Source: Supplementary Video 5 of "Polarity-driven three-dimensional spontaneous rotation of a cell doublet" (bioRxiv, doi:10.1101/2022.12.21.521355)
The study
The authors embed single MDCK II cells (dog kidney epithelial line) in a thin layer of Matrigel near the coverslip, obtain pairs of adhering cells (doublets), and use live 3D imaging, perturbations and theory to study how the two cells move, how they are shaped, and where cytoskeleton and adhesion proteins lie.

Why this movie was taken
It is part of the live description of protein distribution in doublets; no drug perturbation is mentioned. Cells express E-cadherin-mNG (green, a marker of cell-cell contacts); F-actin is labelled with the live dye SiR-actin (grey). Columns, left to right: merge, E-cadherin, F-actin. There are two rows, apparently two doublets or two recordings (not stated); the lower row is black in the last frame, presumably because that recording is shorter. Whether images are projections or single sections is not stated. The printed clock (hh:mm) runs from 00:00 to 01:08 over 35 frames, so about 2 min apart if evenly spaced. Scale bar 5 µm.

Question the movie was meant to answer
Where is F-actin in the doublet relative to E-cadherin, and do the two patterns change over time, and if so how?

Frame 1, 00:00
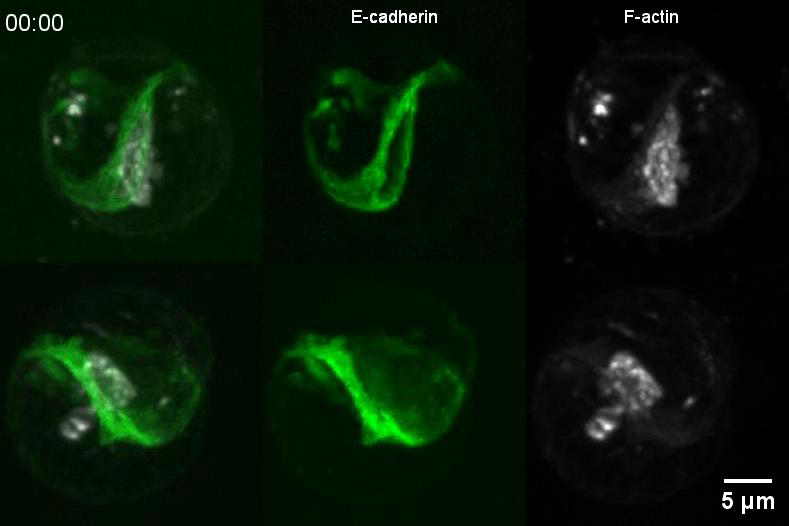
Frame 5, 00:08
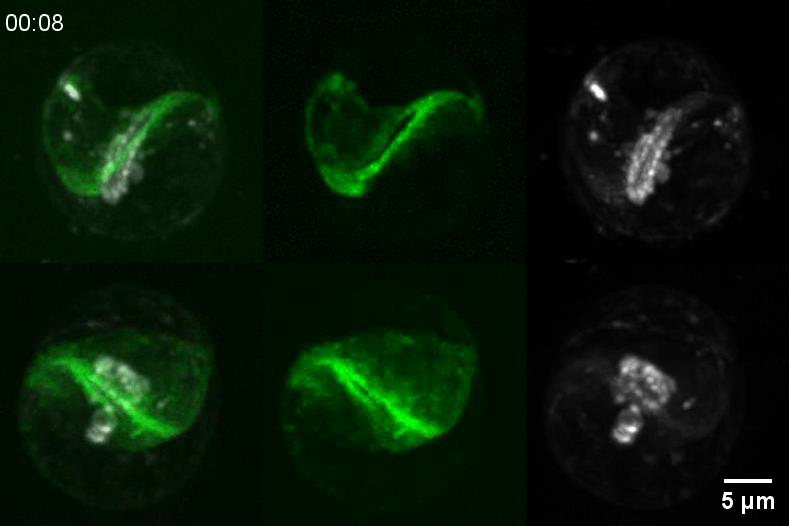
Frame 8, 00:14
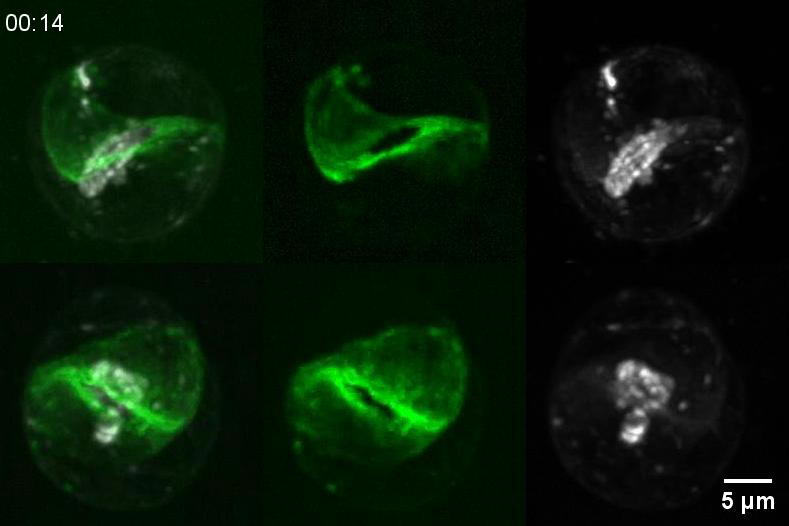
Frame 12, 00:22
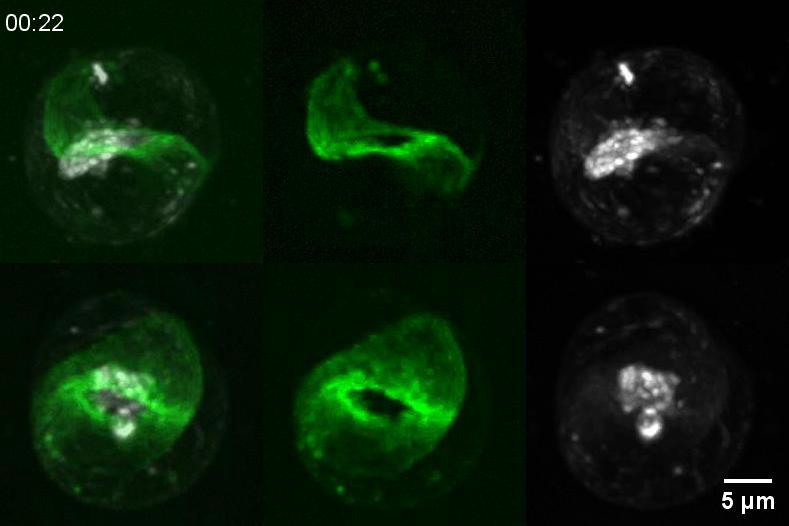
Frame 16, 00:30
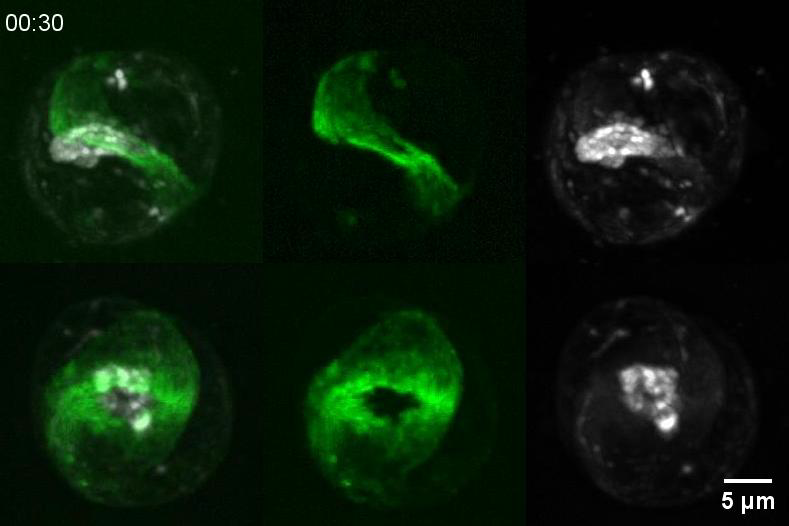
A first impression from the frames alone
The handedness of the contact's bend matches the direction of rotation, with each cell's forward end wrapped over its partner's rear. Seen: the upper contact is S-shaped and turns clockwise through almost half a turn; the lower contact is roughly the mirror image and turns counterclockwise by about 100-120 degrees. The sense of the bend persists through the turn in the upper pair. Established: a passive contact under symmetric tension should be flat, so a lasting antisymmetric bend requires antisymmetric stress. Inference: each cell has a front and a rear, and the two polarities are opposed, so the contact shape records the driving forces; alternatively the bend itself helps drive the turning. With only two doublets this is a pattern, not a law.

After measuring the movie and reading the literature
Paired cells' curved contact points along their spin
In all six spinning pairs of kidney cells measured in two movies, the S-shaped contact between the cells curls forward in the direction of spin, and pairs spinning the other way show the mirror-image S; the source paper already measures this.

What could not be tested comes first. Cause needs the order in which bend and spin appear and disappear; both SV5 doublets already turn at frame 1, and the drug and ablation movies could not be scored with my measure. The 3D contact was not available. What follows is therefore a handedness match, with the cause taken from the source paper.

Two MDCK cells sharing a contact in Matrigel spin together, and the contact is S-shaped. In 6 of 6 doublets from two movies the S curls forward, in the direction of spin. My measure compares E-cadherin orientation in inner and outer rings, and was checked on synthetic spirals, lines and bowls. In SV5 the upper doublet turns clockwise by about 185 degrees, with the matching curl in 25 of 27 usable frames; the lower turns counterclockwise by about 125 degrees, with the matching curl in 28 of 28. F-actin turns the same ways. In SV2, 42 of 48 usable frames agree and 6 do not.

Some measurements go the other way. The upper bend becomes weak and centre-dependent after about frame 27. One SV7 doublet loses and then reverses its bend while still turning. Bend size does not follow speed over time in 3 of 4 SV7 doublets. So the sign is robust, but I cannot support a frame-by-frame link in size.

The reader proposed that opposed cell polarities shape the contact. In SV7 the brightest cortical myosin sits ahead of the contact tip in 172 of 244 frames and behind in 9, as drawn in Fig. 3m and Ext. Fig. 3f. Both tips lead the spin, so each cell's forward flank should lie over its partner's rear; that step is inferred from geometry. The premise that a passive contact is flat is conditional, because a passive model contact can buckle (PMC9803321), though buckling would not pick a sign tied to spin.

None of this is new. The paper states that only the yin-yang mode is correlated with rotation direction (Fig. 2h, n = 14), ties it to opposed myosin polarity (Fig. 3j,k,m), reproduces both in simulation (Fig. 4), and shows that blebbistatin or ablation stops turning and flattens the contact (Fig. 5, Ext. Fig. 7). It credits earlier 2D work for the yin-yang shape.

Verdict: a correct observation and a sound inference, already measured in the source paper with more doublets, in 3D and with perturbations. Interest is low.

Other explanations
1) The bend itself drives rotation. About 0.05. For: handedness matches. Against: in simulations tension gradients from a flat start produce both (Fig. 4e; deflection grows to steady state, Ext. Fig. 6e); my bend size does not track speed in 3 of 4 doublets. Order of events in real cells untested.
2) Passive drag against Matrigel bends the contact. About 0.08. For: would tie sign to rotation; in the model more friction gives more deflection and slower turning (Ext. Fig. 6h). Against: drag alone would be expected to make the tips lag, but they lead (expected sign is inference). May contribute.
3) Passive buckling or unequal tension. About 0.01. Against: neither picks a sign tied to rotation; a bowl scores 0.
4) Projection or centre error. About 0.01. For: late upper frames and SV7 lower-left are centre- or tilt-sensitive. Against: most signs survive centre shifts, flip with rotation direction in the same movie, and repeat in SV7.

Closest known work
Nearest, opened: the source preprint 10.1101/2022.12.21.521355 (no PMC id found). Same cells, same signed bend-rotation correlation, in 3D with perturbations. Left as new: nothing.
It cites 2D endothelial doublets with a yin-yang contact (its ref. 7, not opened) and 2D models giving rotation with interface deformation (refs 12-15, not opened).
PMC9803321 (opened): the same modelling framework with passive adhering doublets whose contact can buckle; no rotating doublet in the passages read.
PMC4686989 (opened): coherent rotation of confined cells with self-propelled particles; mentions earlier two-cell rotation models; no contact shape in the passages read.
PMC9943890 (search result only): rotating T84 colonies, not doublets.

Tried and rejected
First outline (Li threshold) gave wrong radii (135, 83 px) and a meaningless lower-row twist (17 negative, 17 positive); replaced and checked by overlay. SV9: contact too face-on and bowl-shaped, twist wanders through +-90 deg, and title cards slipped through as frames 5-9; not used. SV10: myosin label only, contact not traceable by me. Within-doublet size-speed correlation: absent in 3 of 4. Eight literature searches found no open copy of the paper and no closer prior study.

